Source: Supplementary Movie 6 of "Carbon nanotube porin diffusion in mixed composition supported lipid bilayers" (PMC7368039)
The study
The authors insert carbon nanotube porins (CNTPs; short pieces of 1.5 nm wide carbon nanotube that act as artificial membrane channels) into bilayers of two lipids, DOPC and DMPC, on mica. They use high-speed atomic force microscopy (HS-AFM) and simulations to study how CNTPs behave as the lipid ratio varies. There are no cells.

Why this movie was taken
It is one of three movies (4 to 6) that accompany a supplementary figure on bilayers of different lipid ratios; here DOPC:DMPC is 50:50. It is a single-panel tapping-mode topography recording in buffer at room temperature, with no fluorescent marker; colour presumably shows height (brighter is higher). The paper says CNTPs appear as bumps on the bilayer surface. Imaging rate 2 frames per second; 80 frames of 128 × 128 pixels. No clock or scale bar is visible; a typical scan in the study was 200 × 200 nm, but this movie's scale is unsure.

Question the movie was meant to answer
In a bilayer of this composition, does the CNTP change position or shape over time, and is the surrounding bilayer uniform or divided into distinct regions?

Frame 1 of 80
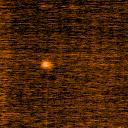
The system is a synthetic membrane: a single bilayer of equal parts DOPC and DMPC resting on mica, with a thin water layer usually separating lipid from mineral. A carbon nanotube porin (CNTP) spans such a bilayer because its hydrophobic wall sits among the lipid tails, while its open ends face water and let water and small ions through the bore. DOPC's kinked, unsaturated chains keep it fluid far below room temperature. DMPC's saturated chains pack into a thicker, stiffer gel near 24 °C, so at room temperature the mixture could stay mixed or separate into domains, with mica friction also affecting the outcome. The movie tests whether the CNTP diffuses laterally through its lipid surroundings or stays held, and whether domains exist around it.

At the start, one compact bump stands above the membrane, most likely the end of one CNTP protruding from the upper leaflet; a small cluster is also possible. It looks much wider than a 1.5 nm tube would, probably because the tip broadens it, so its outline says little about tube shape or tilt. The surrounding bilayer shows no clear step or domain boundary, consistent with well-mixed lipids, although scan-line noise could hide shallow height differences. A single frame cannot yet show mobility.

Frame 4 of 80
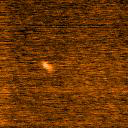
The CNTP stays held in its patch of membrane over these 1.5 s: the bump's centre shifts by no more than a fraction of its own width, too little to separate from stage drift. A porin diffusing as freely as lipids do in fluid bilayers (around 1 µm²/s) would cover more than a micrometre between frames, probably leaving the field, so something must be slowing it strongly. The lower end of the tube may touch the mica through the thin water layer, or the DMPC-containing lipid around it may be viscous; the movie cannot yet tell these apart.

The CNTP may not be alone. A much fainter protrusion shows near one edge, about 90 nm away if the field is 200 nm wide, shifts by some 20 nm between frames and is gone by now. It could be a second, more mobile porin, but it is too weak to be sure.

The held bump's outline changes in every frame, from round to upright, roughly triangular, then oblique. The tube is rigid, so small tilting or jitter of its protruding end during the scan could contribute, but video compression cuts these edges, so I would not read a reorientation. The bilayer shows no lasting domain boundary; its overall brightening is probably image levelling, not thickening.

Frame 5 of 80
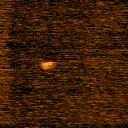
The CNTP remains held at the same spot half a second later: its bump has changed outline again, but its centre has moved by only a small part of its width. The confinement seen earlier therefore continues, though this interval cannot separate drag from the lipids from contact with the mica.

The bump is now broader along the scan lines and shorter across them, where it was oblique before. At this rate the tip crosses the bump in roughly eight lines, or about 30 ms, so a protruding end that wobbles within that time would be recorded at slightly different places on successive lines. Such wobble in a tube held in place is possible, but line noise and compression could give the same outline, so this is not evidence of a lasting tilt.

The bilayer has darkened again along with the bump, which supports the view that the earlier brightening was levelling rather than thickening. No domain edge appears.

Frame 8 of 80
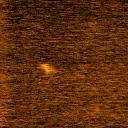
The CNTP remains confined over these 1.5 s, but its bump creeps in one direction, across the scan lines, by a few pixels, roughly half its height on that axis. Such small, same-way steps fit stage drift at least as well as diffusion, and no second fixed object is available to separate them. Even if all of it were porin motion, and if the field is about 200 nm wide, it would correspond to only several nm²/s, around five orders of magnitude below lipid diffusion in a fluid bilayer. Fluid lipid drag alone could hardly slow a tube this narrow so much, so I now favour its lower end touching the mica, with gel-like lipid a weaker alternative.

The bump goes from elongated to compact to oblique, still without a lasting tilt. Its newly flat upper edge coincides with a brightness step running along a scan line, which points to levelling or compression rather than a lipid domain boundary.

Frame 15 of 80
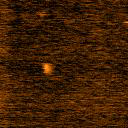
The first CNTP stays held while a fainter protrusion enters this part of the membrane, which suggests that the confinement is local rather than shared by the whole bilayer. It shows 1 s before the current frame at the same edge where a similar faint protrusion appeared in the first second, then takes two steps inward, roughly toward the CNTP. If the field is 200 nm wide, those steps are about 10 to 20 nm each, while the CNTP barely shifts, so stage drift cannot explain them. It may be another porin protruding less, but a loose lipid or nanotube aggregate is also possible. If it is a porin, its mobility argues against uniformly gel-like lipid and fits local pinning of the first tube, perhaps on mica. Another spot, seen at a different edge only in the current frame, may be one more inclusion passing the border.

The held CNTP shows almost no net displacement over 3.5 s, so its earlier creep was not steady drift or sustained migration. Its bump goes from oblique to compact and upright, but the outline fluctuates too much to establish reorientation. No lasting domain boundary appears.

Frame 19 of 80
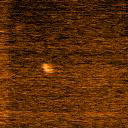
The fainter protrusion wanders through the membrane while the first CNTP stays held, so the contrast in mobility persists. If the faint spot is one object throughout, it steps away from the CNTP, jumps back toward it, then retreats and moves sideways. That corrects my earlier hint of an approach: these reversals look like a random walk, with no sign of attraction or binding. On a 200 nm field, its half-second steps of roughly 13 to 38 nm give about 300 nm²/s, still thousands of times slower than fluid lipid. If it is a porin, it too is probably slowed, perhaps by intermittent contact with the mica. It is weak in the last two frames, so its identity is uncertain.

The held CNTP's bump widens, then slants the same way for three frames, once looking almost two-lobed. Repeated random wobble explains this less well than a tilted tube or two adjacent tubes, though compression could preserve a false outline. No domain boundary appears.

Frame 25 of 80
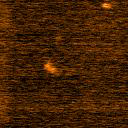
The membrane now holds protrusions of differing mobility, which argues against a uniformly stiff bilayer and could mean local pinning. The first CNTP stays within about its own bump width, while the faint protrusion disappears for one frame. A similar one then appears roughly 60 nm from where it was last seen and about 44 nm from the CNTP, if the field is 200 nm wide, and moves only 5 to 7 nm per frame for 1.5 s. If it is one object, it switched from large steps to small ones. Catching on the mica or a viscous lipid patch could do that, but three short steps are also expected now and then in a plain random walk, and the gap means it could instead be a second object.

A brighter protrusion also enters at the far edge and is fully in view half a second later. Its apparent height, close to the held CNTP's, makes another porin plausible.

The held bump's slant returns after one compact, triangular frame and is now longer. This keeps a tilted tube or a close pair likely, without proving rotation. No domain boundary appears.

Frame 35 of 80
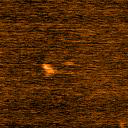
The faint protrusion, if it is one object, moves through the membrane to beside the held CNTP. On a 200 nm field, it first backs off slightly to about 60 nm from the CNTP, comes roughly 25 nm closer within 1 s, takes shorter steps for a while, and ends about 34 nm away. Its steps give about 50 nm²/s, slower than in its first seconds. Mixed long and short steps could mean brief catches on the mica, but a random walk produces them too. The approach is probably chance: the two bumps stay separate, and a few steps cannot demonstrate attraction.

The CNTP stays in place, showing that a mobile neighbour does not dislodge it. Its bump alternates between compact and elongated but repeatedly slants the same way, favouring a fixed tilt or close pair over free rotation; its flat upper edge probably comes from compression.

The bright far-edge protrusion fades to about half its height in half a second, disappears, and something similar shows faintly at the same edge for two frames later on. If it is one object, the same porin can look tall or faint depending on how it moves under the tip. Another protrusion then appears at a far corner in most frames, with identity unknown. No lasting domain boundary appears.

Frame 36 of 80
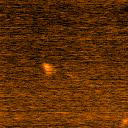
The held CNTP keeps its place over this half second while its fainter neighbour is no longer clearly detectable beside it, so their closeness did not become a visible lasting pairing. The CNTP's bump becomes shorter and more compact rather than larger, which gives no support to the neighbour having joined it. A very weak patch lies roughly 18 nm from the neighbour's last position, if the field is 200 nm wide. That would be an ordinary step for this object, but the patch barely exceeds the line noise. The neighbour may equally have moved too fast to be traced, or protruded too little for the tip to register.

The CNTP's upper end stays put while the far end of its slanted outline shrinks back. A faint slant remains, so a fixed tilt or close pair is still possible, but the straight-cut side is probably compression. The protrusion at the far corner persists, so it is probably a real object. The brighter band near it follows the scan lines, suggesting levelling rather than a lipid domain.

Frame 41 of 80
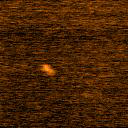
The faint protrusion keeps wandering through the bilayer beside the held CNTP without binding to it. It reappears half a second later about 5 nm from the weak patch I doubted in frame 36, so that patch was probably real. On a 200 nm field, it lies about 44 nm from the CNTP, comes within about 29 nm, then retreats to 40 nm before fading into noise. Its steps of roughly 4 to 15 nm again give about 50 nm²/s, consistent with the same slowed object. The reversal favours chance approach over attraction.

The CNTP stays pinned, but its bump goes from slanted to nearly round and back to slanted, now almost two-lobed, within 1 s. The slant also appears while the neighbour is clearly separate, so the neighbour's joining is not needed to explain it. A close pair or a tilted tube whose protruding end wobbles remains possible; compression may exaggerate the lobes.

The corner protrusion leaves view after half a second, and no lasting domain boundary appears.

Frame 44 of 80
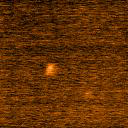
The held CNTP stays near its site, but its protruding end no longer shows the slant. Its bump is still narrow and slanted half a second in, then becomes compact and upright, ending with at most a weak opposite lean. The centre shifts about 4 nm along the scan lines if the field is 200 nm wide, which the changed outline could explain at least in part. This weakens my earlier preference for a fixed tilt. A tube pinned at its base whose free end wobbles fits better, and a close pair that rearranges is still possible, though blocky compression limits both readings.

A faint protrusion becomes clearer roughly 65 to 70 nm from the CNTP, near a weak patch already present at the start. It stays within about 10 nm for 1.5 s; that may be a brief hold on mica or viscous lipid, but a few short steps also fit an ordinary random walk. If it is the earlier wanderer, it has jumped about 30 nm and moved well away from the CNTP, again arguing against binding; the gap in its track leaves a second object possible. The bilayer still shows no lasting domain boundary.

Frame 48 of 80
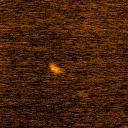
The held CNTP slips to a new place in the membrane. Over the four frames since frame 44 its centre moves a further 8 nm along the scan lines if the field is 200 nm wide, on top of the 4 nm before, so it now sits about 11 nm from where it was 3 s ago. The changing outline cannot account for this, because the bump slants the same way before and after, and its position differs by most of a bump width. Wobble of a free end would return to the same spot, so the tube's contact point itself has probably shifted, perhaps because the tip pushed it along its fast direction. Sudden stage drift is an alternative, with no fixed mark to exclude it.

The outline changes during the slip: the bump leans clearly the opposite way half a second in, becomes compact, then takes up the earlier slant in the last two frames. A tube that loosens, shifts and settles again would look like this, as would a rearranging close pair.

The faint protrusion near it, if one object, steps away to about 79 nm, then returns to about 57 nm, in steps of 9 to 15 nm (roughly 70 nm²/s), again like a slowed random walk. A brighter streak appears elsewhere for a single frame; that may be a fast-moving object or line noise. No lasting domain boundary appears.

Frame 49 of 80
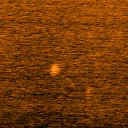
The CNTP stays pinned while its protruding end loses the slant again within half a second. Its bump is now a compact, upright oval with at most a slight opposite lean, and its centre shifts only about 2 nm if the field is 200 nm wide. Such quick loss of the lean again favours a tube caught at its base with a wobbling free end over a fixed tilt. A rearranging close pair remains possible, and compression had squared off part of the previous outline.

The faint protrusion, more distinct now, takes a step of about 10 nm, mostly sideways relative to the CNTP, and ends roughly 63 nm away. That is an ordinary step for the slowed walk (about 50 nm²/s), with no sign of attraction. A weaker patch between the two barely exceeds the noise, so I would not count it as another porin.

The bilayer brightens gradually toward one side across the scan lines, without a sharp step, which suggests levelling rather than a thicker lipid domain.

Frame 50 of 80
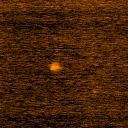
The CNTP stays confined near its present site, but its protruding end shifts and its outline changes again within half a second. The bump goes from an upright oval to a low, broad triangle, and its centre moves about 3 to 4 nm across the scan lines if the field is 200 nm wide. A porin roughly 10 nm long, typical in other work, could shift its end by a few nanometres by tilting about a caught base. A small slip at the mica or a rearranging close pair is also possible, and compression has cut the lower edge, which inflates the apparent shift.

The faint protrusion has nearly faded into the noise. If the weak patch still visible is the same object, it stepped about 10 nm, to roughly 73 nm from the CNTP, continuing its slowed walk without attraction.

The whole bilayer darkens, and its darker bands follow the scan lines, so this is probably levelling rather than thinning or domain formation.

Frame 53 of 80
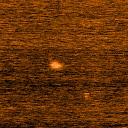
The CNTP shifts a little further the same way, while the fainter protrusion keeps wandering. On a 200 nm field, the held bump's centre moves another 3 nm across the scan lines, making about 6 nm in 2 s with the half-second before. It does not swing back within these frames, so this looks more like a second small slip of the contact point, or drift, than wobble about one fixed base. Its outline goes from triangular to broad and flat, leans weakly the opposite way for one frame, then is broad with a hint of the usual lean. A rearranging close pair remains possible, since compression squares the outline.

The wanderer lies about 60 nm from the CNTP, is only doubtfully traceable half a second later, then reappears about 67 nm away. That is a net move of some 8 nm in 1 s, much like its earlier slowed walk, with no sign of attraction. The contrast in mobility between the two therefore persists.

A sharp brightness step crosses the whole bilayer along a scan line, lies elsewhere half a second later, and is gone by now. A lipid domain boundary is unlikely to be this straight and brief, so I read it as a height offset in scanning or levelling.

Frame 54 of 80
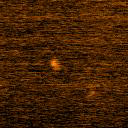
The CNTP stays pinned while its protruding end takes up a clear slant within half a second. Its bump changes from broad and tapering to narrower and oblique, apparently strengthening the lean hinted at before, while its centre moves only about 3 nm if the field is 200 nm wide. A large change of outline with little displacement is what a tube tipping about a caught base would give. The slanted bump is also brighter at one end and fades toward the other, as a tilted tube might look, but two adjacent tubes of unequal height would look similar, and compression limits how far to trust this.

The faint protrusion steps about 9 nm, mostly away from the CNTP, and ends roughly 74 nm from it. That is an ordinary step for the slowed walk, again without attraction. It looks more diffuse, perhaps because it moved during the scan.

The bilayer darkens overall without a domain edge, so this is probably levelling.

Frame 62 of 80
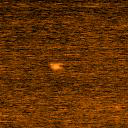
The faint protrusion makes a longer run away from the CNTP and then lingers, again moving like a slowed random walk. If it is one object, and on a 200 nm field, it goes from about 74 to 114 nm from the CNTP within 2 s (roughly 70 nm²/s), then spends the next 2 s within about 15 nm. It does not stop there: it steps some 14 nm out and 14 nm back between shorter steps, so its rate (near 55 nm²/s) is hardly lower and no arrest need be invoked. The outward steps look directed, but so few are compatible with chance. Leaving this far argues further against lasting attraction between the two.

The CNTP stays pinned, its centre shifting about 4 to 5 nm. It loses the slant within half a second, and its bump is then mostly broad along the scan lines, with a more compact frame and one in which the usual slant returns. A wobbling end on a caught base still fits, as does a rearranging pair; the flat upper edge is probably compression. No lasting domain boundary appears.

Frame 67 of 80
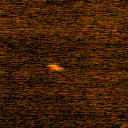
The faint protrusion moves off toward a corner of the field and its identity becomes uncertain. If it is one object on a 200 nm field, it takes two steps of about 18 to 19 nm in 1 s (roughly 170 nm²/s), going from about 115 to 142 nm from the CNTP. The spot reached in the corner is nearly twice as bright as the wanderer, however, and resembles the protrusion seen in that same corner some 15 s earlier. It may therefore be a different porin lying near the edge, with the wanderer already lost. The corner spot is missing for one frame, shows again and is only a trace by now, perhaps crossing the edge and coming back. Two long steps are not enough to show release from a catch.

The CNTP stays pinned, its centre moving only 2 to 3 nm per frame. Its end goes from broad to slanted for two frames, flat for one, then slanted the same way. This suggests a wobble with a preferred lean, or a close pair; compression trims the lower edge now. The overall darkening is probably levelling, and no domain boundary appears.

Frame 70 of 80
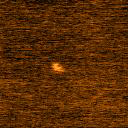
The CNTP stays pinned while its protruding end swings to the opposite lean and back within 1 s. Its bump becomes taller with a weak opposite lean half a second in, then slants the usual way for the last two frames, fuller and less flattened than at the start. The centre shifts only about 2 to 3 nm if the field is 200 nm wide. A quick return to the same slant supports a caught base with a wobbling end that has a preferred lean; a close pair remains possible, and compression still cuts one side.

The wanderer can no longer be followed with confidence. The corner trace is gone, and brief faint patches appear about 60, then 120, then perhaps 78 nm from the CNTP. Linking them would need steps of roughly 40 to 80 nm, well beyond its usual walk, so they may be different objects or scan noise, and I would not infer faster diffusion.

The bilayer brightens broadly without a stable boundary, probably through levelling.

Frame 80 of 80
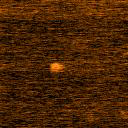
The CNTP stays pinned to the end of the recording. Its centre wanders by up to about 6 nm during these 5 s but ends only about 2 nm from where it began, if the field is 200 nm wide, so here, unlike the lasting slip around frames 42 to 48, it returns. Its protruding end keeps the usual lean for most of the interval, sometimes steeper, sometimes flatter, then ends compact and broad. That supports a caught base with a wobbling end and a preferred lean. A close pair remains possible, and compression squares the final outline.

The wanderer is not traceable. Two brighter spots, about half as prominent as the CNTP, show at one edge for single frames 3 s apart, so inclusions still pass the border; neither these nor fainter patches in the last frame can be linked to it. It probably left this area or protruded too little to register.

Sharp brightness steps cross the bilayer but follow the scan lines and do not last, so they are probably scanning offsets. The 50:50 bilayer thus shows no resolvable domains, although noise could hide shallow ones, and mica contact remains an inference.

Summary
The system is a supported lipid bilayer in which a carbon nanotube porin probably appears as a protruding end. The tube's hydrophobic wall would sit among the lipid tails, while lipid viscosity and contact with mica can resist its movement. Throughout the 40 s, one bright CNTP stays confined to a small area, but it is not fixed. If the field is 200 nm wide, it creeps about 6 nm in the first 5 s, holds still for about 16 s, slips about 11 nm along the scan lines between about 21 and 23.5 s, shifts about 6 nm across them by 26 s, then holds again. It ends about 16 nm from its start. Its outline slants one way in nearly every frame before the slip, mostly loses that slant while it moves, and partly regains it.

A fainter protrusion shows near one edge in the first second and again from about 6 s. It wanders, comes within about 30 nm of the CNTP by about 18 s, then separates, and moves toward a corner by about 31 s, after which it cannot be followed. Gaps mean it may be several objects. Other spots appear briefly at the edges. No lasting lipid domain appears.

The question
The movie answers this partly. The CNTP's position changes little and in episodes: compare frames 41 and 48, which have the same slant but lie about 11 nm apart. Without a fixed reference, stage drift cannot be excluded, but in the companion 70:30 movie many held bumps drift together slowly and steadily, unlike this sudden shift. Its apparent shape changes often, from slanted in frame 19 to upright in 44, broad in 53 and compact in 80. The rigid tube itself is unlikely to deform; wobble, a close pair, tip effects and compression remain possible causes. The bilayer looks uniform at this resolution. Its brightness steps follow the scan lines and do not last (frames 52 and 75), so they are probably scanning or levelling effects. Shallow or very small domains could be hidden by noise.

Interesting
First, the held CNTP slips in a short episode (frames 42 to 48) and loses its usual slant as it does so. Its contact point may have loosened and re-seated, perhaps pushed by the tip. Confidence is moderate that the position changed, low for the cause. Fixed mica marks and varied tapping force would test it.

Second, the held bump often returns to one slant (frames 19, 41, 54 and 70). A tube caught at its base could have a preferred tilt, or two tubes could sit together. In simulations, nanotubes longer than the bilayer is thick tilt to reduce hydrophobic mismatch, and nanotubes readily cluster (PMC10880049), so either is plausible. Confidence is low because compression alters the outline. Raw height data, a rotated scan direction and simulated tip images would help.

Third, the wanderer is slow, at about 70 nm²/s from about 10 s on, thousands of times slower than fluid lipid. Its long and short steps do not clearly differ from one uniform random walk, so temporary catching is only a guess. Objects moving much faster would not be traced at all. In the companion 85:15 movie, which has a scale, a near-fixed bump and slow walkers (roughly 1 to 40 nm²/s) also coexist. A high DMPC fraction is therefore not needed for slow motion, which leaves mica contact a reasonable suspect. Faster imaging on cushioned and bare supports, above and below DMPC's melting temperature, would test that.

